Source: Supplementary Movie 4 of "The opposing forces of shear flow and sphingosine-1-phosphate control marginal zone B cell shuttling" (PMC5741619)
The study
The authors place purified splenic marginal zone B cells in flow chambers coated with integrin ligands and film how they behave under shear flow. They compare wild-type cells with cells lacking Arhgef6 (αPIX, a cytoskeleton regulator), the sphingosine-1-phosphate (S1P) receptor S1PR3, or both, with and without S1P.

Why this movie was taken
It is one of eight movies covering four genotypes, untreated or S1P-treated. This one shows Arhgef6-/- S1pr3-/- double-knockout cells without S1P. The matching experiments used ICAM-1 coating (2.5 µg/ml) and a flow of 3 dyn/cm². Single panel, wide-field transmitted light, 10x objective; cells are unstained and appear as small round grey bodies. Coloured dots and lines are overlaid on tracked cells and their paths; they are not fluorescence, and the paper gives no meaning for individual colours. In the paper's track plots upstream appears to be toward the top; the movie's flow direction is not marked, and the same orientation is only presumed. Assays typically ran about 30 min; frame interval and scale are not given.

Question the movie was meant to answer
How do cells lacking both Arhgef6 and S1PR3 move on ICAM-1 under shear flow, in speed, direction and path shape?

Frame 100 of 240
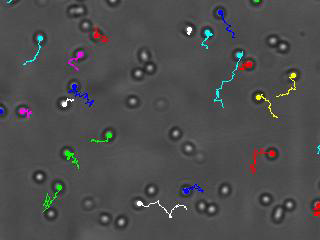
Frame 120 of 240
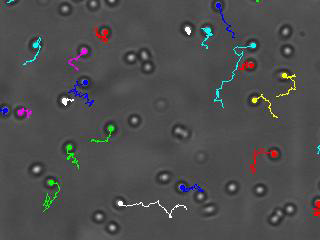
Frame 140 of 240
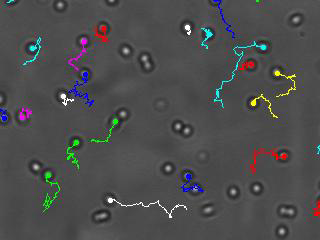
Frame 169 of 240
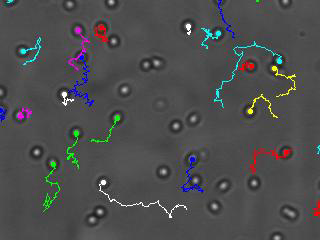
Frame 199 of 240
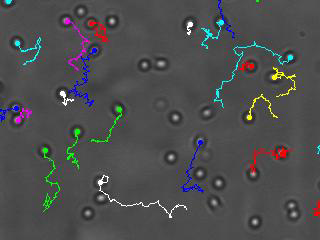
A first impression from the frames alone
Detachment looks two-step: cells are caught within a diameter of their site before they disappear. The notes record eight abrupt losses. In four, the last visible frame already shows the cell displaced downstream, twice by nearly a diameter. At the stated 3 dyn/cm2 and water-like viscosity, a freely released cell near the wall should be carried away at roughly a millimetre per second. Catching it by chance within one diameter in several of eight cases would then be unlikely. The cells may be held briefly after the main LFA-1 contact fails, by a membrane tether, a residual rear adhesion or rebinding, before final loss. Two had been climbing, so release may occur during rear retraction.

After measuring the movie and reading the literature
Cells slip downstream just before flow removes them
In five films of mouse spleen B cells crawling under flow, all 27 cells we could score as they came loose had shifted in the direction of flow in their last measured step, usually slightly and in six cases by about half a cell or more, which suggests that something still held them for a moment.

What cannot be tested comes first: exposure time, frame interval and scale are not given, and a tether would not be visible at 10x. The cause of what follows is inference.

Marginal zone B cells crawl on ICAM-1 while flow comes from the top of the image, as the authors state for every movie. The first reader noticed that some unmarked cells shift downstream just before vanishing.

The shift is there. In movie 4 the cells lost after frames 126, 171, 186 and 199 make last downstream steps of 4.7, 1.7, 11.7 and 11.0 pixels. Touching cells are about 7-9 pixels apart, so two lurches exceed a diameter. Among 5,227 steps in that movie only two pass 6 pixels along the flow axis, and both are the last before loss.

It repeats. In movies 1, 2, 4, 6 and 8, 27 of 27 scored losses end with a downstream step (median 1.9 pixels), against a control mean of -0.06. Ten are about 3 pixels or more and six exceed 4; these six are all in movies 4 and 6. Movie 3 had no scorable loss; movies 5 and 7 were not opened. Sideways motion shows no bias, and other cells do not move at the same time. A weaker bias one and two steps earlier (23/27, 21/27) may reflect cells that happen to be crawling downstream.

Some measurements go against a simple reading. Three of the 27 last steps are within noise, sizes are continuous rather than in two classes, two larger cases are slightly broader along the flow axis in the last frame, one scored cell slid on rather than vanishing, and a search for recapture downstream found no general effect.

A free cell should travel at hundreds of micrometres per second (assumed scale and viscosity), so six cells found within about 12 pixels suggest that some adhesion remained. One cell in movie 6 slides down over several frames, and one of a touching pair shifts about a diameter and stays. Tether, rear bonds, rolling and rebinding cannot be told apart; 'two-step' is not supported; rear retraction is untestable.

The source paper plots only how many cells remain (Figs 1a, 6c); Fig. 7, for this experiment, shows tracks and averages. The nearest paper opened describes rounding and contact loss before detachment in Dictyostelium. New here is the measured downstream slip in crawling B cells, a modest case of a familiar idea: contact yields before it breaks. The literature search was short.

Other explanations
1) Chance capture of freely released cells: about 4%. For: lurched cells usually vanish by the next frame; two images slightly broader along y. Against: 6/27 caught within 12 px, most not smeared.
2) Brief dip in pump flow (Ibidi pump): about 5%. For: flow is not recorded; attached neighbours might not react. Against: scattered frames, no common displacement of neighbours.
3) Tracking or overlay error: about 2%. Against: unmarked cells checked by eye. One such case was found and dropped.
4) Crawling bias, cells crawling downstream detach more: plausible (about 40%) for the small steps two and three back and for part of the 1-2 px last steps. Does not explain 4-12 px.
5) Collision or neighbour effects: may contribute in movie 4 frame 126 and movie 6 frame 144, both near another cell; isolated cells also lurch (movie 4 frame 186, movie 6 frame 117).
6) Release during rear retraction: cannot be tested; front and rear are not resolved.

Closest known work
Nearest opened: PMC11592243 (passages), Dictyostelium under shear: cells stop migrating, round up with less contact, then detach. Same: gradual loss of contact precedes detachment of a crawling cell. What is left as new: measured downstream slip in the last step before loss, in B cells on ICAM-1, with counts and a control. PMC5741619 (source, passages opened): only the amount of detachment.
Seen as search openings only, not opened: PMC2824748 (simulations; LFA-1 clustering may aid rebinding), PMC5349612 (rolling cells and membrane tethers), PMC10431918 (CD31 and detachment at the neutrophil uropod), PMC10651737 and PMC6527389 (upstream migration on ICAM-1). These could contain closer descriptions that I did not read.

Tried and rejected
First detector gave false hits and timed out; replaced by a template that finds the visible cells, checked on an overlay. Recapture of lost cells downstream: two apparent matches (movie 2 frame 99, movie 8 frame 220) proved to be cells already present; the single remaining match (p=0.034) is the slow slide in movie 6, so general recapture came out against. Apparent surviving lurches in movie 2 and movie 8 frame 105 gave no clear further case on viewing; the movie 8 one lies in a cell cluster. Genotype or S1P difference: not tested, too few losses. Flow-dip synchrony: none found. Visible tether: none seen at this resolution. Not run: movies 5 and 7; blinded scoring of losses.

